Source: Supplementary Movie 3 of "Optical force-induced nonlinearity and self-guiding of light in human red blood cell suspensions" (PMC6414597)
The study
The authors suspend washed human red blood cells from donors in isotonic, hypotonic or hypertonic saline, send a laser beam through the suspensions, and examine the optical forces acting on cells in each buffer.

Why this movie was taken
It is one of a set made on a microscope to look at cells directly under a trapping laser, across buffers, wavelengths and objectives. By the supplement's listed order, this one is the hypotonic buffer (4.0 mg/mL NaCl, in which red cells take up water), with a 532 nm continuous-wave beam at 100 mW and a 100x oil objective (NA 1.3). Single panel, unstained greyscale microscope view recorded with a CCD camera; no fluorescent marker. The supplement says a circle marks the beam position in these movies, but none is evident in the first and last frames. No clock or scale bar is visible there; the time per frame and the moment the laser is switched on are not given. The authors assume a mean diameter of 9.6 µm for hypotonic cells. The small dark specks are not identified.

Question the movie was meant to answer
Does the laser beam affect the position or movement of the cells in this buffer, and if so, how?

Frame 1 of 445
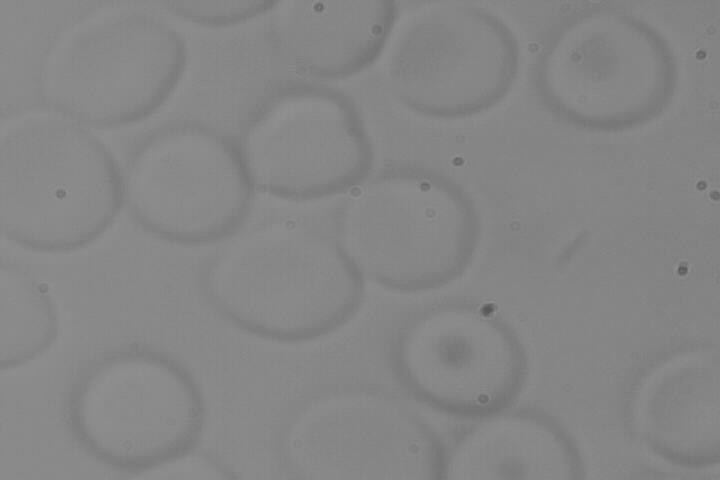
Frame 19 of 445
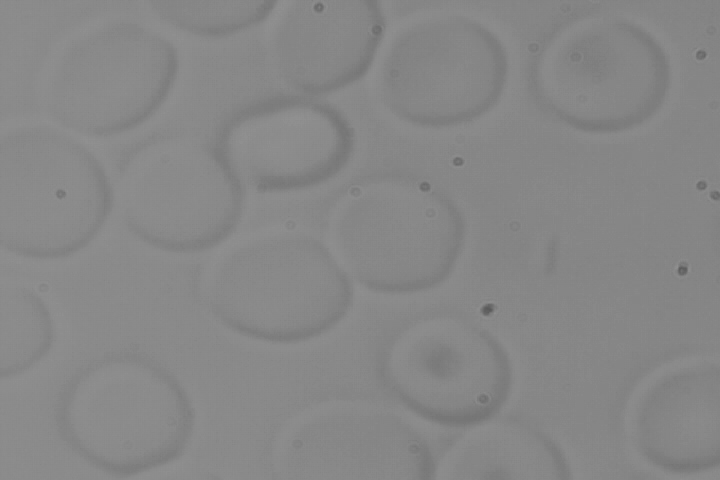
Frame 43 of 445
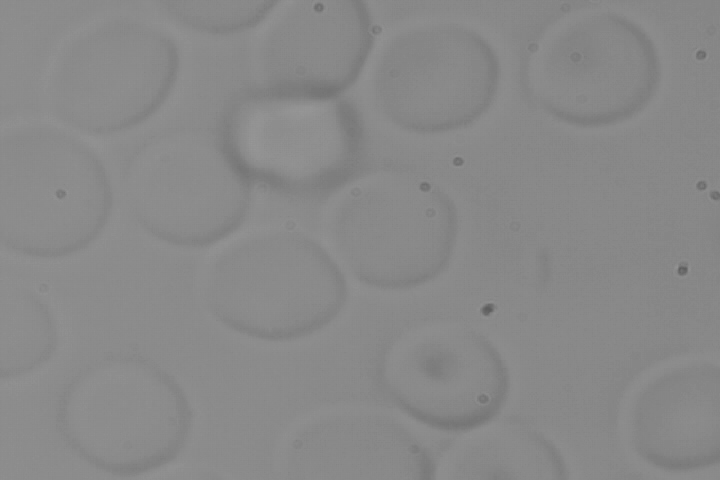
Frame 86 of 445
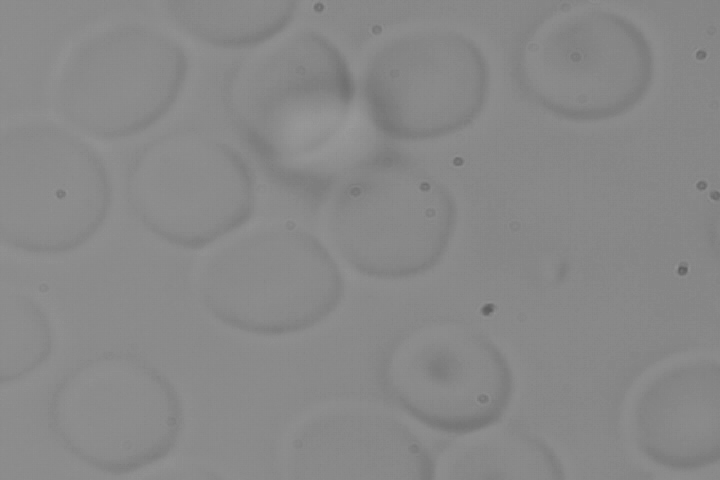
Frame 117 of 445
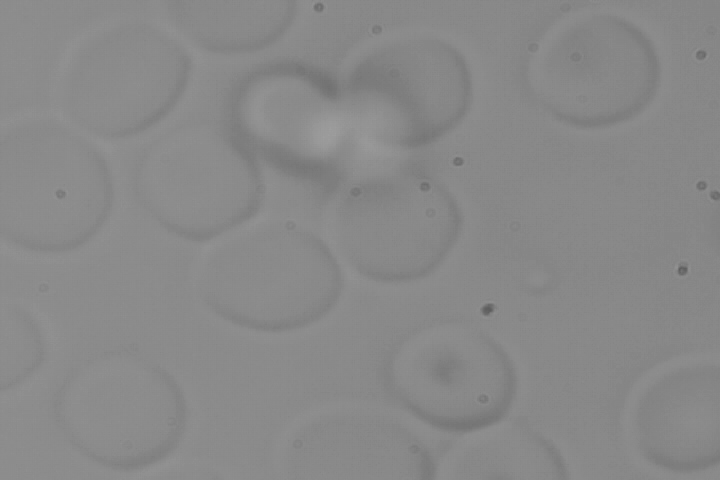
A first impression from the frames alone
The broad 'swollen' cells may still be flattened; a 9.6 µm outline cannot be a fully swollen normal sphere. Seen: the third cell is broad before capture but narrows to well under half its original width, so at least this cell is probably flattened. Established: a human red cell has roughly 130-140 µm² of membrane, which stretches only a few percent before lysis. A sphere 9.6 µm wide would need about 290 µm², whereas the two faces of a disc that wide total about 145 µm². Inference: if the authors' assumed diameter fits these cells, they are flattened, perhaps intact cells with spare membrane, cells spread on glass or partly emptied cells, and a spherical optical-force model would misstate size and torque. The movie has no scale, so the diameter itself cannot be checked here.

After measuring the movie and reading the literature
One swollen red cell is flattened, not spherical
In dilute saline, where the paper treats red cells as 9.6 µm spheres, the one cell that could be measured from the side was only about half as thick as it was broad, and a true 9.6 µm ball would need about twice the membrane a red cell has.

The limits come first. Only one of about five captured cells turns cleanly side-on, the movie has no scale, and three-dimensional shape and haemoglobin were not measured. The claim therefore concerns one cell, plus a geometric objection to an assumption.

A red cell in dilute saline takes up water, but its membrane hardly stretches. It thickens, and a cell that becomes a sphere is narrower than the original disc. The paper treats hypotonic cells as spheres averaging 9.6 µm, which would need 290 µm² of membrane and 463 fL.

The narrowing is real in that one cell. It thins smoothly over frames 352-391 and remains a bar to the end. Rim to rim the bar is 52-56 px, against 95-108 px face-on, a ratio of 0.48-0.59. That is less extreme than first described; only the bright core is thinner. One edge-on cell in the isotonic movie gives about 0.31 against its neighbours, so the hypotonic cell appears thicker than normal yet flattened.

Osmotic arithmetic is consistent. With phosphate and KCl, the buffer is about 164 mOsm effective. Eight of nine plausible volume and area pairs predict ratios of 0.41-0.64; the ninth predicts a near-sphere, 0.93. Near-spherical cells elsewhere in the field are thus not excluded.

Size can be checked in another picture. In Fig. S4a, with its 10 µm bar, none of eight cells measured by eye reaches 9.6 µm; they average about 7.5 µm, and several neighbours are polygonal or notched. Between movies, hypotonic cells are 0.96-0.99 times isotonic width by outer edge but 1.09 times rim to rim. These disagree, so some widening is possible, but neither reaches 1.20, which a control detected.

The published corner frequency and stiffness return 9.58 µm for an assumed viscosity of 1.0 mPa s, so the size assumption appears to enter the result. A 7.5 µm sphere would lower hypotonic stiffness by about a fifth, leaving it the lowest if the other two values stand. The authors call the shape a simplification and use the values as a guide.

Bending by the beam remains a serious rival because the bar is kinked; it would also need spare membrane. Ghosts and spreading on glass are untested for other cells.

Trap-induced turning and osmolarity-dependent trapping are already reviewed, and shape-dependent stiffness is computed elsewhere. What remains is a modest correction to one assumption, not new biology.

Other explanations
1. Folding or bending by the beam rather than pure rotation (about 15% as main cause; some contribution likely). For: the bar is kinked and concave on one side in frames 385-410. It would still need spare membrane, but would make the bar width a poor thickness estimate.
2. Refraction, defocus or overlap artefact (about 5-10%). For: another defocused cell slides beneath it. Against: continuous narrowing, persistence for about 50 frames.
3. Leaky or resealed ghosts (about 10-15% for some pale cells; overlaps with the main reading). For: weak contrast here, very pale cells in Fig. S4a. Against: calculated volume is below the lysis limit in all nine input sets, narrowly in one. The authors' clear supernatant after illumination argues against laser lysis.
4. Cells spread on glass (about 5-10% for uncaptured cells; untested). Against, for captured cells only: they slide.
5. Near-spherical cell: under 5% for the measured cell; open for the others.

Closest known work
Nearest: PMC7140472 (opened passages), review: a biconcave red cell turns on its side, or is folded, in a single trap, and trapping time depends on osmolarity. Same: reorientation of a flattened cell. Left as new: a rough side-on ratio for one hypotonic cell and its conflict with the 9.6 µm sphere.
PMC8719701 (opened passages): 3D tomography; mean areas 128 µm² in PBS and 166 µm² in Alsever's, far below 290 µm². Differs: no trap.
PMC9867239 (opened passages): ray-optics model not restricted to fully swollen spheres; covers intermediate shapes. Differs: simulation.
PMC13671685 (opened passages): shape changes computed stiffness and orientation (oblate: 5.74 against 1.30 pN/µm on two axes). Differs: simulation.
PMC5048416, PMC6494803: abstracts only, on red-cell surface area and surface-to-volume ratio.

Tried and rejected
Absolute calibration of Movie 3 was not possible: no scale bar, and no shown link to Fig. S4's pixel size. Equal scale of Movies 2 and 3 is inferred from a shared dust pattern, which identifies the camera, and the stated 100x objective. Automatic widths in frames 385-405 (58.5, 38, 43.5 px) were set aside because the profiles caught internal structure. Automatic bar length failed. Treating the buffer as 4.0 mg/mL NaCl alone, near lysis, was dropped on reading Methods. Haemoglobin loss could not be judged from brightness because focus differs. The first script failed. The other captured cells were not measured edge-on.

